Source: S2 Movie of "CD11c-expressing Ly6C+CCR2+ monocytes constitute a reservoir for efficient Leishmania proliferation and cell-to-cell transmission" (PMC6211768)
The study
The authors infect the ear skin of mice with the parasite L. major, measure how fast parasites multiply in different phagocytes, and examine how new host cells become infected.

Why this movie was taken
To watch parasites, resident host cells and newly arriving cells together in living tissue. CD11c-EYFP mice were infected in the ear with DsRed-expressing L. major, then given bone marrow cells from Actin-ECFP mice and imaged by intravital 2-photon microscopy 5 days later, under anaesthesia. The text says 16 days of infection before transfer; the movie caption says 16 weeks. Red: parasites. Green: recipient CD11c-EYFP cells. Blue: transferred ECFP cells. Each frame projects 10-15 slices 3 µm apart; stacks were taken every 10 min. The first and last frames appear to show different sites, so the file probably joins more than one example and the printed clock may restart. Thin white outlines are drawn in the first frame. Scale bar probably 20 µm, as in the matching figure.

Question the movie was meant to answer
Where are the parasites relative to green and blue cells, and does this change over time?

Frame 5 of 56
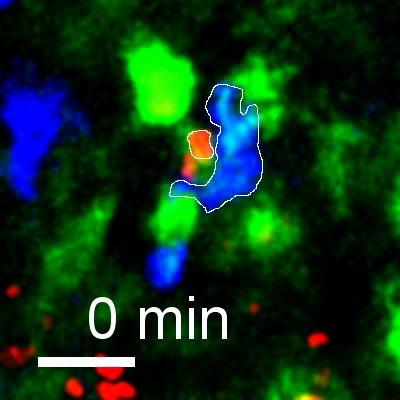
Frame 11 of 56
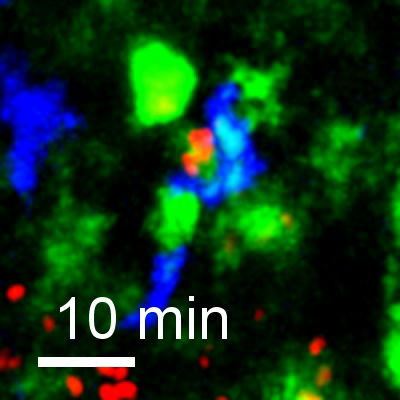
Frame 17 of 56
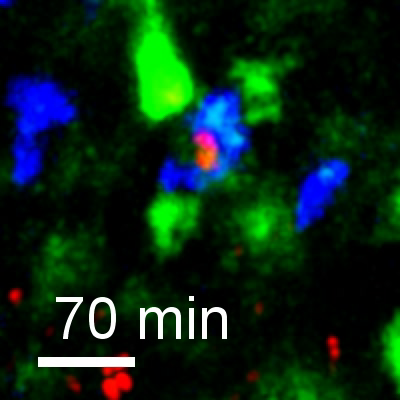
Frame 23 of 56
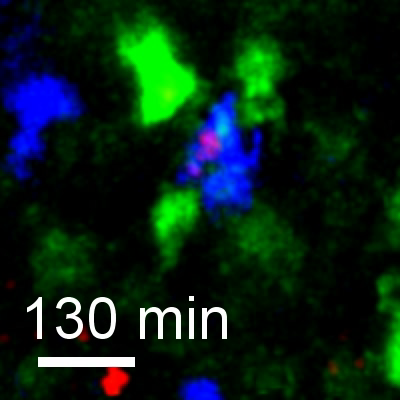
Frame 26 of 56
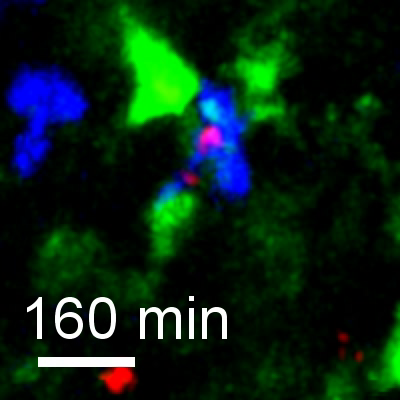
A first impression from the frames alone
Mixed ECFP and EYFP signal is present before uptake, then shrinks from a long strip to a compact spot. Seen: a strip of mixed signal fills much of the newcomer's upper body at 0-50 min. It breaks into patches at 100-120 min and is a compact spot near the cell's upper end at 160 min. The neighbouring newcomer is similarly bright in ECFP but shows almost no EYFP. Established by the design: donor cells carry no CD11c-EYFP gene, so EYFP in them would have to be acquired. Inference: the newcomer may have eaten CD11c-cell material before the movie and be compacting or degrading it, which would mark it as an already active eater. EYFP also dims in neighbours, so the apparent loss is partly uncertain.

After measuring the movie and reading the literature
One newcomer cell carried host label before infection
In one of the four filmed or pictured cases, a newly arrived immune cell in infected mouse skin already contained a patch of another cell's fluorescent label before it took up the tracked parasite; the other three showed none, so the patch does not appear to be needed for infection.

The decisive controls are missing: there are no raw slices with unsaturated ECFP and no images of ECFP marrow in hosts without EYFP. And the broad reading, that a green patch marks a newcomer about to eat parasites, has the count against it. A body-filling patch is visible in 1 of the paper's 4 shown transfers: S2 example 1, but not example 2 or either S5 case.

Within that one cell the signal is real in the file. A sharp green strip lies in the blue newcomer from the first time point, at 221-250 of 255 over 0-40 min. Green pixels above 100 occur in it at all 17 time points, but in none of 17 for the left newcomer and none of 5 for one at the lower edge. Small mobile newcomers do score at 5 of 8 times examined, probably by passing over green cells. The strip precedes entry of the outlined parasite, which lies within blue by 80-100 min.

The best evidence that it is enclosed is Fig 7C. Depth sections at 0, 70 and 100 min show green surrounded by blue, with blue apparently lower there. The strip also keeps its brightness when the touching green cell fades. Its movement is weaker evidence: it follows the newcomer in x (rho 0.81) but hardly in y (0.39), and it was segmented inside the cell. With 3 µm slices, a gripped host process is the main rival; channel arithmetic leaves a spectral artefact possible.

The shrinkage is uncertain. Fixed-threshold area falls from 1007 to 269 px, but green elsewhere falls to 0.26-0.71. After scaling, area falls to 406-516 px, with an irregular course, a peak that recovers from 133 to 210, and an end spot that may be another object. Degradation is not shown.

The paper pictures the patch but the passages read do not mention it. The nearest paper, PMC10443809, found with nonfluorescent recipients as control that newcomers gain host YFP, more so if infected. That makes acquired label ordinary. What remains new is only order: in one cell, label came before the tracked parasite, whereas in vitro the corpse is often eaten after it. How the material entered was not filmed.

I hold enclosed host material in this cell at about 0.5, degradation at about 0.25, and predisposition at about 0.05.

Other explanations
1. Host CD11c process or fragment gripped or indented by the newcomer, not internalised (about 0.25). For: joins the upper-right green cell in projection at 0 min; poor depth resolution; weak co-movement in y. Against: enclosed in XZ at three times; brightness unrelated to that neighbour.

2. ECFP bleed-through or imperfect channel subtraction (about 0.15). For: 506/20 and 543/20 filters, channel arithmetic, saturated blue; an over-range ECFP signal plus subtraction could imitate a green spot with a blue dip. Against: left newcomer 0 px in 17 of 17 stacks; the large bright-blue cell in S5 right shows no EYFP; strip has its own outline.

3. Projection overlap (about 0.05 for the strip; likely for diffuse lower-body green and the mobile newcomer). For: mobile newcomer's green comes and goes. Against: Fig 7C sections.

4. Autofluorescence (about 0.05). Not excluded; no matching red signal in the strip.

5. For the shrinkage only: dimming, focus change, change of shape or a different end object (about 0.7 together). For: other green falls to 0.26-0.71, irregular course and recovery of peak. Against: smaller size persists with scaled thresholds.

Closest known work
Nearest: PMC10443809 (opened at passages; same mouse system). Marrow cells moved into CD11c-YFP hosts gain YFP compared with nonfluorescent hosts, and infected newcomers carry more than uninfected ones. Same: host label inside newcomers, linked with infection. Differs: end-point flow cytometry, read as uptake together with the parasite; the passages read do not time YFP before the parasite or follow it. Left as new: only the order in time, in one cell.
PMC6211768 (source, opened at passages): in vitro, host corpse eaten hours after the parasite.
PMC7660907 (opened at passages): skin macrophages engulf infected and uninfected dying neutrophils in vivo; suggests engulfed GFP may be degraded within hours. Other cells and stage.
PMC4912690 (opened at passages): corpse engulfment primes fly macrophages for responses to damage and infection. Same idea as the 'already active eater', different organism.
PMC3019512 (abstract only): recruited macrophages eat infected remnants and become infected, M. marinum.

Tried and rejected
'Patch marks a cell primed to take up parasites': 3 of 4 takers lack a visible patch. Newcomer in S5 right already held parasites at 0 min without visible EYFP, so earlier eating need not leave this label. Co-movement as proof of being inside: only x follows, and the test is biased. Mobile newcomer as a second positive: green comes and goes with overlap. Lower-body green: diffuse, overlies the host region. Blue-green correlation as a bleed-through test: blue is saturated. Fixed-threshold shrinkage: exaggerated by dimming. Measuring Fig 7C in pixels: file not available to scripts, so judged by eye.

